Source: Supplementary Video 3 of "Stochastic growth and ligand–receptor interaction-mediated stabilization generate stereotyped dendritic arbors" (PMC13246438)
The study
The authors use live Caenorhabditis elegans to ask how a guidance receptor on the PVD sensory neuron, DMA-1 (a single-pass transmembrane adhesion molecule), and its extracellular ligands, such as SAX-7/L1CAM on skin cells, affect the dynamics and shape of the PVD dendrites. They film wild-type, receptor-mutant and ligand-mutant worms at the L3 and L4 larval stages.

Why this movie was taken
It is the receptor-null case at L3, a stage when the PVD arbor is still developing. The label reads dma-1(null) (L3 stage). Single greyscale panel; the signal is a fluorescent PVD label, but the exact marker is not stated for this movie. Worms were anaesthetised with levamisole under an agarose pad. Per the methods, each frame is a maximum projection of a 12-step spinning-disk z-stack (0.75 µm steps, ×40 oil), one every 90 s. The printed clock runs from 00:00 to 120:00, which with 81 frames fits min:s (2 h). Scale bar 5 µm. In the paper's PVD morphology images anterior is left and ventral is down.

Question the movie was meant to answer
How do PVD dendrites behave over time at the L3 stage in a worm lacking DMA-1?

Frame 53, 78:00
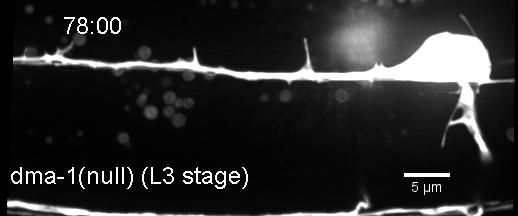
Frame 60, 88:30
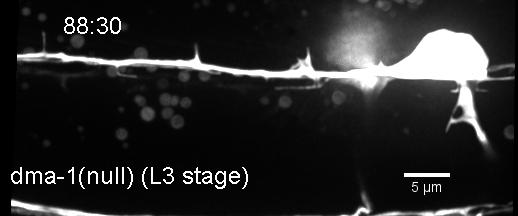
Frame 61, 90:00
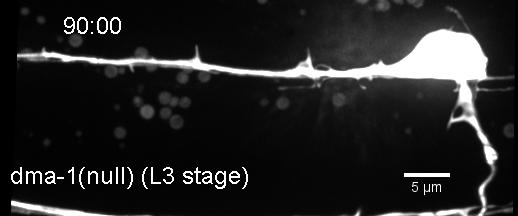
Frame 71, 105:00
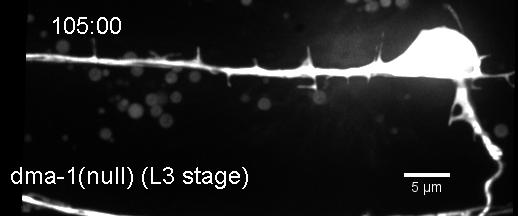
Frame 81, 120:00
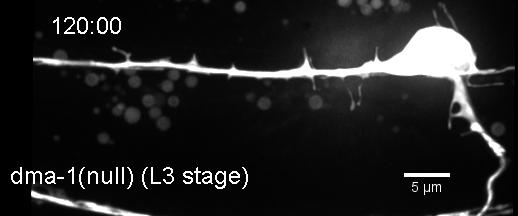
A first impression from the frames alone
An L-shaped tip about 4 µm out looks like a brief attempt at a tertiary turn without DMA-1. Seen: at 96:00 the ventral filament at the looped site reaches about 4 µm from the primary and ends in a short foot, roughly 0.5 µm, bent anteriorly at nearly a right angle. It grew past a node about 1 µm out that already carried an arm running alongside the primary. The distal part is gone by 99:00 while the node and arm remain. The summary says turns occur only about 1 µm out, so this is an exception. Inference: the tip may have met a real boundary or residual cue, such as a SAX-7 stripe or muscle edge, through another receptor, and turned without anchoring. A chance bend or a retraction hook would look similar.

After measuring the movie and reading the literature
One brief bent tip in a receptorless dendrite
In one worm lacking the receptor DMA-1, a thin dendrite sprout about 4 µm long had a half-micron bent tip in a single frame, then straightened and withdrew; this looks more like ordinary sprout bending than an attempt to follow a cue, but the movie cannot settle it.

The tests that would decide the cause cannot be run here: no SAX-7 or tissue border is labelled, there are no single z-planes, and frames are 90 s apart. One measurement also went against my reading, and is given below.

The bent tip is real. At 96:00 a ventral filament stands about 4.5 µm from the primary dendrite of a dma-1(null) L3 worm and ends in a 0.5-0.6 µm anterior foot, continuous with its shaft and about five times brighter than background. It is seen in 1 of 81 frames. At 97:30 the shaft remains but the tip is straight and blunt; by 99:00 the shaft is gone. The foot therefore disappeared before the shaft did, which the first reader did not report.

Was it an attempted tertiary turn? Several findings weigh against. The one wild-type ventral turn I measured lies 9.8 µm out, three quarters of the way to the ventral bundle, against roughly a third here (different animals, and rolling makes this approximate). Another ventral filament in this worm goes straight through the same depth to 5.4 µm, though about 25 µm away. Filopodia in this movie bend on both sides and in both directions. Bent tips also form in the sax-7(null), lect-2(null) and dma-1(ΔLRR) movies, so bending alone is not evidence of SAX-7 sensing.

One finding weighs the other way. Of 4 ventral filaments I could trace to about 4 µm, 3 lie within about 5 µm of each other along the primary and stop at about 4.1, 4.7 and 4.5-4.8 µm. One stays there for five frames, and another has its bulbous tip displaced anteriorly. A local obstacle or border near the soma would do this; so could a typical filopodium length. Automated tracing placed 84 of 89 bent tip-frames within 2 µm, but repeats filaments and missed two faint ones, so it cannot decide.

I favour ordinary bending of an unanchored filopodium (about 70%), with a retraction hook or movement during the stack next (about 16%) and a border or cue third (about 10%). What is seen is the bend, its depth and its brief life; the cause is untested, and the claim covers one filament in one worm.

The source paper already says, of this movie, that filopodia emerge and completely retract. Its dma-1(null) images show turned or sharply bent branches (Fig. 1b; Fig. 6b), and the L4 dma-1(null) movie has turned arms present at 0, 60 and 120 min. It plots counts and lengths, not bends. What remains new is a single-frame detail of low interest.

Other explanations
(1) Retraction hook, or tip movement during the 12-step z-stack: about 16%. For: shaft straightens, fades and is gone within two frames. Untestable here, no planes or slice timing. 
(2) Local border or cue read without DMA-1 (SAX-7 stripe, muscle edge or other obstacle): about 10%. For: 3 of 4 far ventral filaments near this place stop at about 4.1-4.8 µm with bulbous tips, A's displaced anteriorly; SAX-7 is still present in the mutant; turned arms exist in dma-1(null). Against: one frame, too shallow for the wild-type tertiary line, only 1 of 3 shows a right angle, C crosses the depth elsewhere. No border is labelled. 
(3) Separate filament or granule overlap: about 3%. Foot and shaft are continuous; the granule is on the opposite side. 
(4) Noise or compression: <1%, about 5-fold contrast.

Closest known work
Nearest: PMC13246438 (source, opened). Same: filopodia emerge and fully retract in dma-1(null) in this very movie; bent or turned branches are visible in its dma-1(null) images (Fig. 1b, Fig. 6b). Differs: it does not describe this one-frame foot. What is left as new is that single detail. 
PMC12680191 (passages opened): receptor-null has sparse branches; secondaries are stochastic and can retract; SAX-7 lies along sublateral tracts where tertiaries form. No tip-bend analysis in the passages read. 
PMC8290545 (passages opened): L3 filopodia and swellings, model in which filopodia retract without ligand; no bend analysis seen. 
PMC5079751 (passages opened): LECT-2 complex, branch counts including dma-1(wy686); no tip bends seen.

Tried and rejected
Noise and granule/second-filament overlap: rejected from pixel values and continuity. Match to the wild-type tertiary line: rejected by depth, on one wild-type turn. 'Only exception to bends at about 1 µm': partly upheld; 84 of 89 flagged tip-frames bend within 2 µm, but 1.5-2.5 µm bends are seen by eye and few filaments reach 4 µm, so the denominator is too small. My first claim that nothing favoured a border: withdrawn after a check, where 3 of 4 far ventral filaments stop at similar depths. No statistics were attempted on bend distance, since frames repeat the same filaments and the tracer fails near haze. The 12 px/µm reading for the dma-1(null) L4 movie was a detection error (46 px bar).

